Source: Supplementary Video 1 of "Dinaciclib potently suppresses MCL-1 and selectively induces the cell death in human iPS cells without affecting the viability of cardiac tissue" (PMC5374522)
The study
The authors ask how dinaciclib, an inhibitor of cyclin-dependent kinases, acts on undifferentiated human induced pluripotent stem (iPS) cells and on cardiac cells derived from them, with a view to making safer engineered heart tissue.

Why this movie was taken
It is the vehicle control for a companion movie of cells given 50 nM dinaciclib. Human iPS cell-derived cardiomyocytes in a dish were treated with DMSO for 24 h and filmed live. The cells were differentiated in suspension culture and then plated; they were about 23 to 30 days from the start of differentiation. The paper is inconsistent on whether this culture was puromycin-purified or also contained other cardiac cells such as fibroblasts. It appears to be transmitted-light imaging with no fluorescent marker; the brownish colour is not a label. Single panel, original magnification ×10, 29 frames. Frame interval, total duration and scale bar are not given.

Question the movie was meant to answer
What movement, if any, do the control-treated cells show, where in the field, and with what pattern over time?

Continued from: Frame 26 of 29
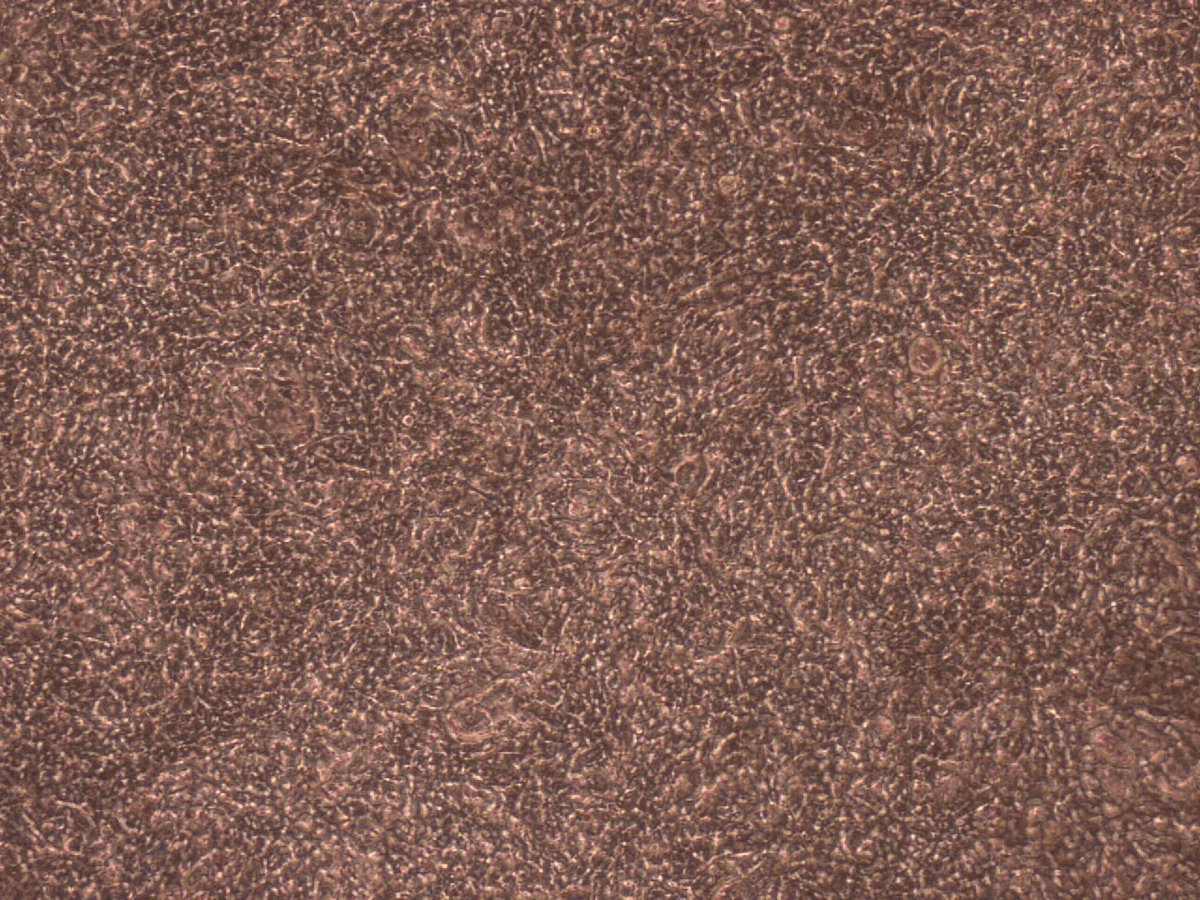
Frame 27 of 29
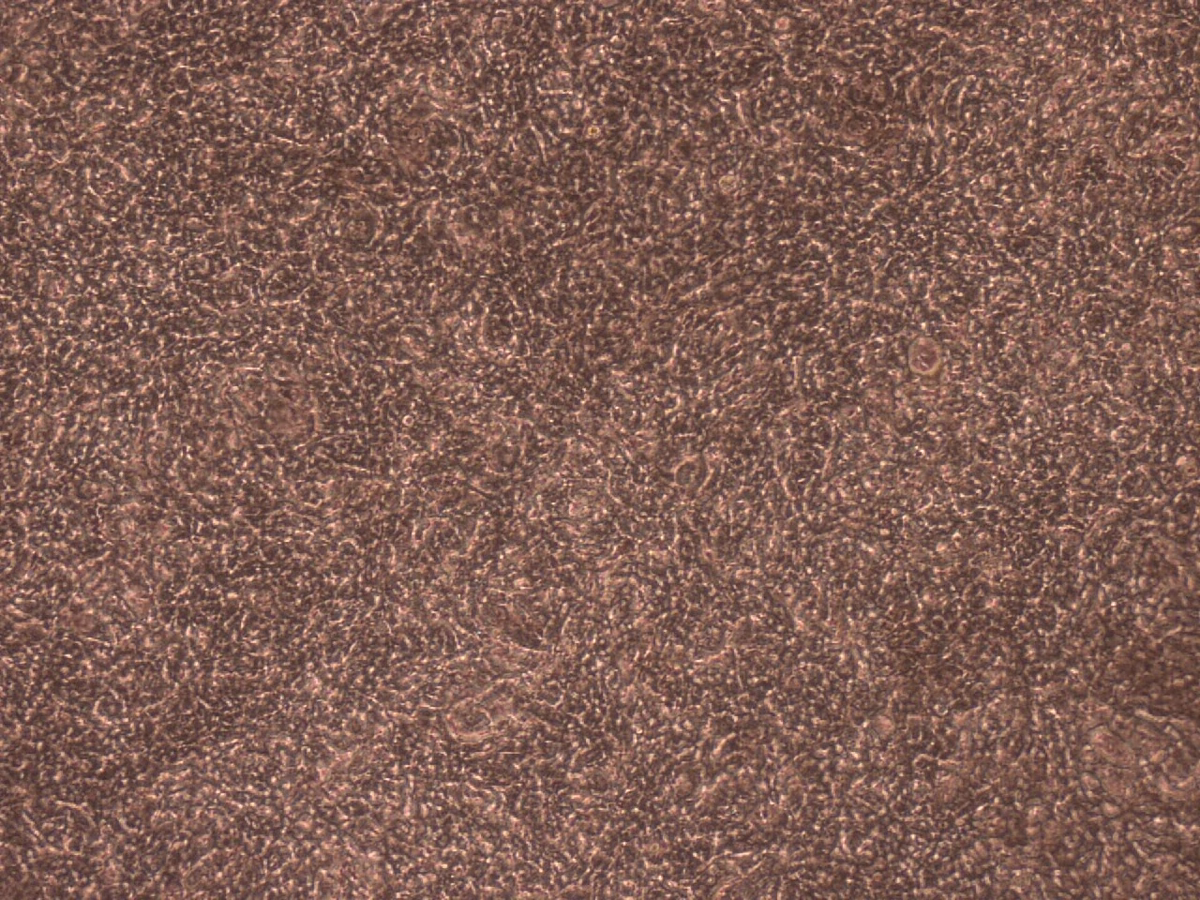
The cardiomyocytes have come nearly to rest and are in the slow, late part of relaxation from the beat that began at frame 24. The small ring-shaped body, the pale mound-like patch and the spindle-shaped patch with its curved border hold their spacing by eye, while the small displacement left after the fast recoil shrinks slightly further. The large rounded body's interior becomes a little crisper, and the fine texture changes much less than in the preceding steps, consistent with the last flattening of the cells.

The sheet lies about as far from rest as it did at frame 10, so the two beats share an abrupt uneven pull, a fast recoil and then a slow settling. That similarity suggests that calcium removal, cross-bridge detachment and elastic recoil work reproducibly under DMSO, although none is imaged directly. It strengthens the case for reversible spontaneous beating, but two beats give a single interval and do not settle regularity.

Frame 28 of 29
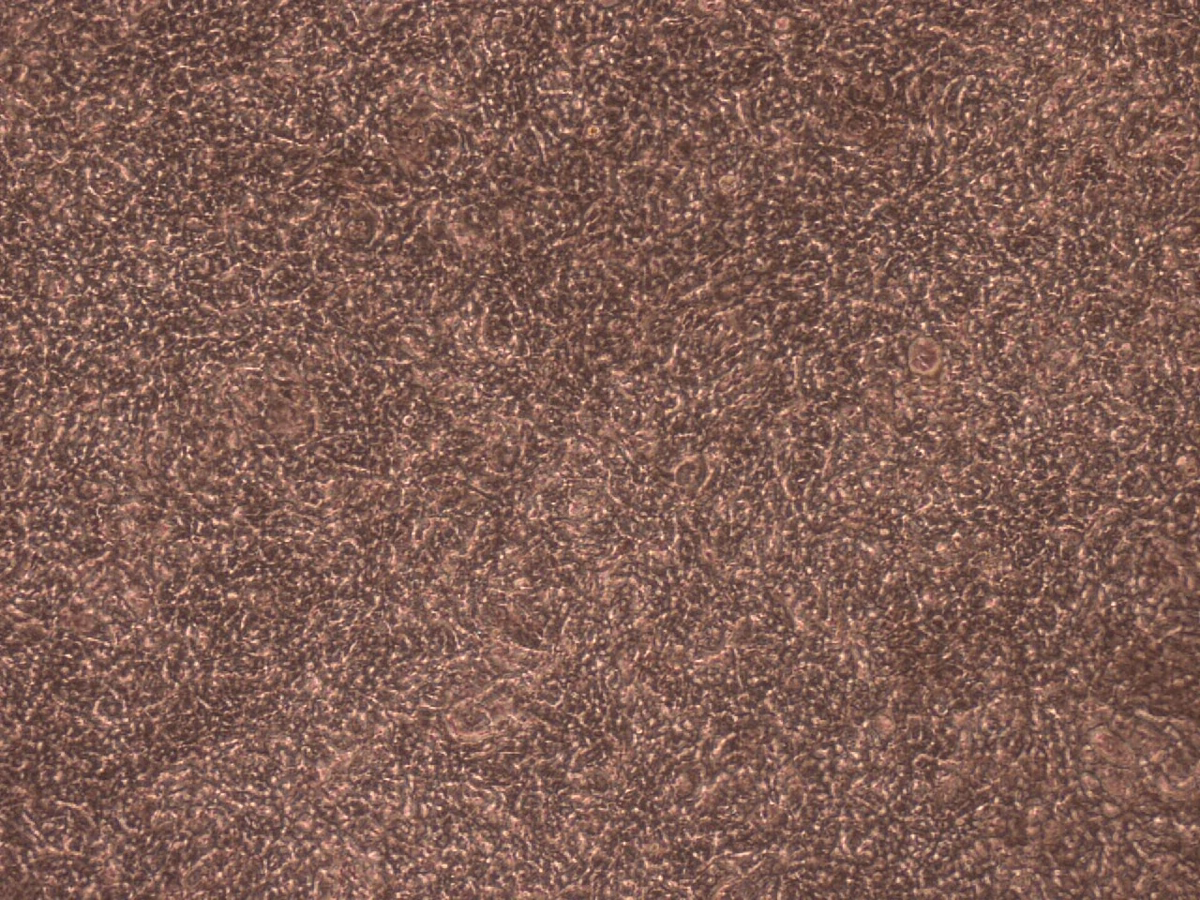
The cardiomyocytes are mechanically quiet to the eye, most likely entering diastole after the beat that began at frame 24. The small ring-shaped body, the large rounded body and the spindle-shaped patch with its curved border keep their positions and spacing, and the slight softening of fine granules is no larger than compression flicker. Only a small remainder of the contraction's displacement is still fading, about as much as was left at frame 11. Calcium is probably near its resting level, with few cross-bridges bearing force.

The two beats began sixteen steps apart, and the slightly more advanced recoil at frame 9's counterpart fits a spacing of roughly sixteen to seventeen steps. A next beat on that cycle would fall well beyond the end of the movie, so this pause is no sign of arrest or arrhythmia under DMSO.

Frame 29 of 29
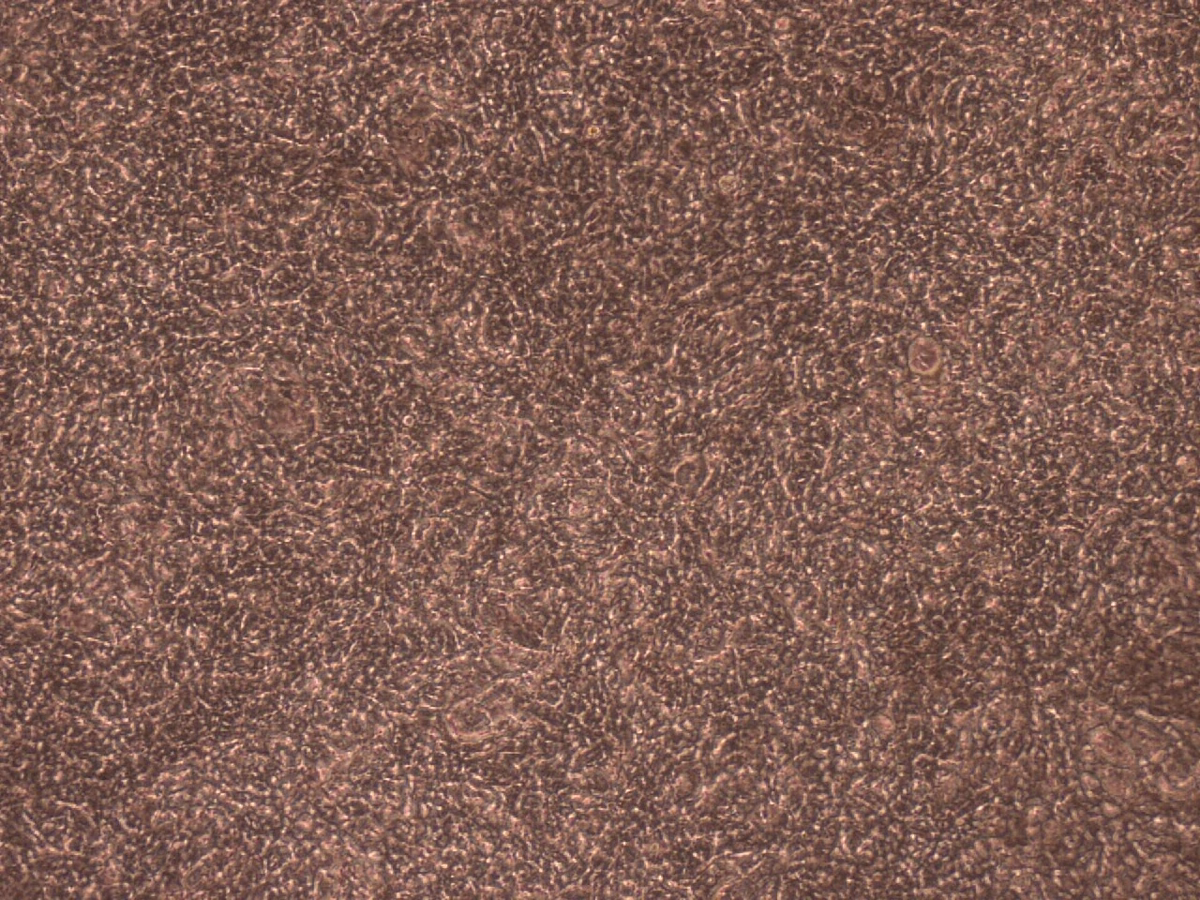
The cardiomyocytes end the movie mechanically quiet, most likely in diastole. The small ring-shaped body, the pale mound-like patch and the large rounded body keep their positions and spacing, and the last trace of the second beat's displacement is still fading slowly. The slight crispening of fine granules and borders comes without any shared pull, so I would not count it as the start of a beat.

Over the whole movie, the sheet shows long stillness broken by two brief, widespread contractions, one seen at frame 8 and one at frames 24 and 25. Each draws the same regions in the same directions, recoils by about four-fifths within one step of the most displaced frame, then settles slowly. This fits spontaneous, reversible beating under DMSO, probably driven by conducted action potentials and calcium cycling, although neither is imaged. Cells remain attached throughout. Two events and an unknown frame interval leave rate, regularity and the site of origin unresolved, and passive cells may be among those that moved.

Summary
Human iPS cell-derived cardiomyocytes can depolarize spontaneously. In such cells, calcium entry and release let myosin pull on actin, calcium removal allows relaxation, and gap junctions can synchronize neighbours. Here the dense, attached sheet rests through frame 7. At frame 8 it is abruptly displaced: regions move in different, partly opposed directions, by up to nearly 1% of the field's width, and refraction changes widely, probably as cells shorten and thicken. By frame 9 about four-fifths of the displacement is gone, and the rest fades slowly over the following frames. The sheet stays quiet through frame 23. A second contraction is part-way at frame 24, largest at 25, mostly reversed at 26 and settling slowly through 29. The two contractions share nearly the same displacement pattern and return to nearly the same resting shape, which supports reversible contraction with elastic recoil. Membrane voltage, calcium and sarcomeres are not imaged. Real times are unavailable because the frame interval is not given.

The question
The DMSO-treated cells show small, brief, reversible movements across most of the field, best explained by spontaneous beating. Two beats are seen, at frame 8 and at frames 24-25, about sixteen to seventeen frame steps apart, with a long rest between them. The small ring-shaped body shifts toward the pale mound-like patch, the large rounded body moves the opposite way, cells in the band between them are stretched, and the spindle-shaped patch and its curved border move about as much as the average landmark. Opposed local movement that repeats so closely is not explained by stage drift or a focus change alone. Rate, regularity, origin and direction of spread remain unresolved. The companion movie of dinaciclib-treated cells also shows brief, repeated displacement, about every twelve to thirteen frames, but without frame intervals, and with one field each, rates and strength cannot be compared.

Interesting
First, the same regions are pulled in the same directions in both beats, so the sheet seems to have a fixed mechanical layout of stronger pullers and stretched neighbours. Confidence is high for the repeated pattern and low for which cells generate the force. Traction-force mapping, then troponin T and vimentin staining of the same field, would separate contractile from passive regions.

Second, at frame 24 the side of the sheet around the ring-shaped body is already strongly pulled while cells beyond the spindle-shaped patch have scarcely moved; they catch up at frame 25, and relaxation is then more even. This could be conduction, slower force development or stiffer neighbours. Confidence is moderate for the stagger and low for its cause, because only one beat was caught in mid-rise. In other human iPS cell-derived cardiomyocyte sheets contraction starts at several sites although excitation crosses from one region [PMC7511828]. Simultaneous high-speed voltage and motion imaging would test this.

Third, each recoil is fast at first and then has a long, faint tail. Fast and slow phases of relaxation have been described in such sheets [PMC7511828]; here the tail could be residual cross-bridges or viscous give in the matrix. Confidence is moderate. Calcium imaging with motion tracking, with and without a myosin inhibitor, would distinguish them.

